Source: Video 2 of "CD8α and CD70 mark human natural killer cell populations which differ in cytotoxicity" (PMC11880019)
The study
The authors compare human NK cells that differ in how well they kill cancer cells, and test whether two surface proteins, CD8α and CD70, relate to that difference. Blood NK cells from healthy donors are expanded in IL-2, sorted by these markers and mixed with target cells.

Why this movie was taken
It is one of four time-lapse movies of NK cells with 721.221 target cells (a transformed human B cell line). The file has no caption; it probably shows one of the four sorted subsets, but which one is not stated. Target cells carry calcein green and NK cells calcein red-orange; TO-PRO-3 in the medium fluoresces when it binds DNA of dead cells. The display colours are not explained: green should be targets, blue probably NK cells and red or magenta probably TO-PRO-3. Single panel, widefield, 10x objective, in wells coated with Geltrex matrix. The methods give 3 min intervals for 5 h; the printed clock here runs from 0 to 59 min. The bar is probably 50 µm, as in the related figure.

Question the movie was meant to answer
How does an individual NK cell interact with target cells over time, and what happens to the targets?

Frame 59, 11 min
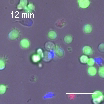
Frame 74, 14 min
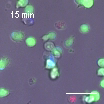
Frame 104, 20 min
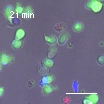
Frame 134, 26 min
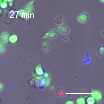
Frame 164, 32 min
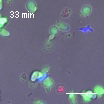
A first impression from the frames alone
A swollen, calcein-free ghost with an apparent inner body stays TO-PRO-3-dark for about 47 min. Seen: the cell is pale from 12 min, full-sized or swollen at 35-59 min, with inner ring-like structure at 44-56 min, yet has at most a trace of TO-PRO-3. An already dead cell in the same field is strongly positive throughout, so the channel works. Established: loss of a small dye such as calcein normally implies that TO-PRO-3 can enter. Inference: possible explanations are pores too small or too brief for enough dye, a nucleus lost or digested by granzyme-activated nucleases, local dye depletion, or a display threshold hiding weak staining. A lysis route with delayed DNA staining would bias death counts based on TO-PRO-3.

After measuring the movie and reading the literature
Killed cells lose calcein before DNA dye enters
In four movies, five of eight followed remnants of cells that had lost their green dye stayed almost unstained by a dead-cell dye for as long as they were followed, while three turned red, so losing one dye and taking up the other can be well separated in time.

What the movie cannot tell comes first: with no raw far-red images, lysed-cell control or nuclear label, the cause of the missing stain is untested.

When an NK cell perforates a target, small dyes should leak out and DNA dyes leak in. The first reader saw a target that seemed to do only the first. It is there, with limits. At 36-59 min a round ghost beside the NK cluster is about 21 um across in 4 of 6 measured frames, against 14.5 um for most live targets. Its corrected red signal is -4 to 6 display units; a corpse in the field gives 48-61. One fifth of the corpse's colour would have been obvious. Against full darkness, the later frames average about 8% of the corpse, possibly a slow onset.

The stated 47 min is less secure. Frames change every 3 min and the cell is tangled at 21-33 min, so about 23 min is firm. All 3 ghosts measured in this movie fail to redden, though one is followed only about 10 min under NK blue spill, and one keeps residual green.

Across four movies, 5 of 8 measured ghosts stay near background and 3 redden. They were chosen for visibility, so this is not a rate. An isolated ghost in Video 3, emptied by 18 min, climbs from about 2 to 46 units by 95 min; one in Video 1 rises within about 15 min. Beside one NK cell in Video 4 one ghost reaches 43 units while its neighbour stays near or below zero. That pair speaks against a dead channel or bulk dye shortage. Two results oppose a special state: the Video 3 ghost had only about 12-21% of its reference at a similar age, and one Video 3 target looks red while still green, so grey-before-red is not universal.

Display clipping is unlikely, because background red appears unclipped. Insensitivity probably contributes: the listed filters contain no far-red excitation, while earlier work used 642 nm. An inner ring speaks weakly against a digested nucleus.

The paper half-contains this. Fig. 5A draws grey before red and ends 'time to kill' at grey; Fig. 5B marks this movie's grey targets as dead. It reports no delay, but its scoring would not miss these cells. The nearest opened paper shows dye-specific delays in dying cells; perforin hits without DNA-dye entry are also known. What remains is an NK-killed example and one diverging pair: a new case of a known kind.

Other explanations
1. Low detection sensitivity (contributing, about 60%; sole cause, about 15-20%). FOR: the listed filter sets (395/460, 470/525, 570/645) contain no far-red excitation; the laboratory's earlier work used 642 nm. AGAINST as sole cause: bright, dim and unstained remnants share a field.
2. Display black level hiding weak red (about 10%). AGAINST: main-movie background R-G is +11 early, falling to +2, suggesting red is not clipped (assumes neutral brightfield), and a dead cell of about 17-23 units is visible. Raw data needed.
3. Nucleus lost or digested (about 10%). AGAINST: inner ring, which may be optical. Not testable without a nuclear label.
4. Local dye depletion (below 5%). AGAINST: 1 uM bulk dye; ghost A is isolated; stained and unstained ghosts adjoin one NK cell in Video 4.
5. Transient pore, then resealing (about 30%; may be part of the best explanation). FOR: ghost A keeps stable green for 35 min. AGAINST: B is nearly empty; A's green may be bound dye, autofluorescence or incomplete killing.
6. Ghost B is more than one cell (about 20% for 12-33 min). Affects duration, not the dark state at 36-59 min.

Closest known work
Nearest: PMC8289853 (opened): dying cells can admit one DNA dye (7-AAD) while another (SYTOX Blue) is delayed, depending on gasdermin E; notes TO-PRO-3 can enter via pannexin. Differs: Fas-triggered fibrosarcoma cells, no NK cells, no calcein. Left as new: only the NK-killed, calcein-empty, TO-PRO-3-dark example and the diverging neighbours in one NK cell's cluster.
PMC3171411 (opened): perforin doses that deliver granzyme excluded propidium iodide and Sytox Green. Differs: purified perforin; no calcein-empty swollen ghost.
PMC8785960 (opened): same laboratory and dyes; lytic perforin gives rapid TO-PRO-3 influx, 150 kDa dextran after about 60 s; 642 nm excitation. No dark ghost in passages read.
PMC8008054 (opened): 221 targets, calcein and TO-PRO-3 time-lapse; no delay in passages read.
PMC3464457, PMC4820656 (opened): NK killing scored by calcein loss, with or without a second marker independent of membrane integrity.
PMC8323222 (opened): NK necrotic killing with PI entry 1-1.5 min after actin change; fast, unlike here.
PMC8984481 (opened): review; perforin gives swelling necrosis or apoptosis; repair possible.
PMC1828617, PMC6092488, PMC6122987 (opened): nothing relevant in passages read.

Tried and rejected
Red minus the mean or maximum of green and blue: rejected, because residual calcein and NK blue drive it negative; replaced by red-minus-blue with crosstalk correction (median slopes 0.04-0.20). Following ghost B at 12-33 min by eye: rejected as continuous evidence because of overlap. Strongly negative NK-adjacent values were not read as absence of red. Automatic diameter of ghost A followed an inner edge; not used. Staining delays were not compared quantitatively between movies: display scaling differs and few cells are isolated. No dead-cell reference was measured in Videos 1 and 4. Ghosts were chosen for visibility, so 5 of 8 is not a population rate. Literature search covers open-access titles and abstracts only.

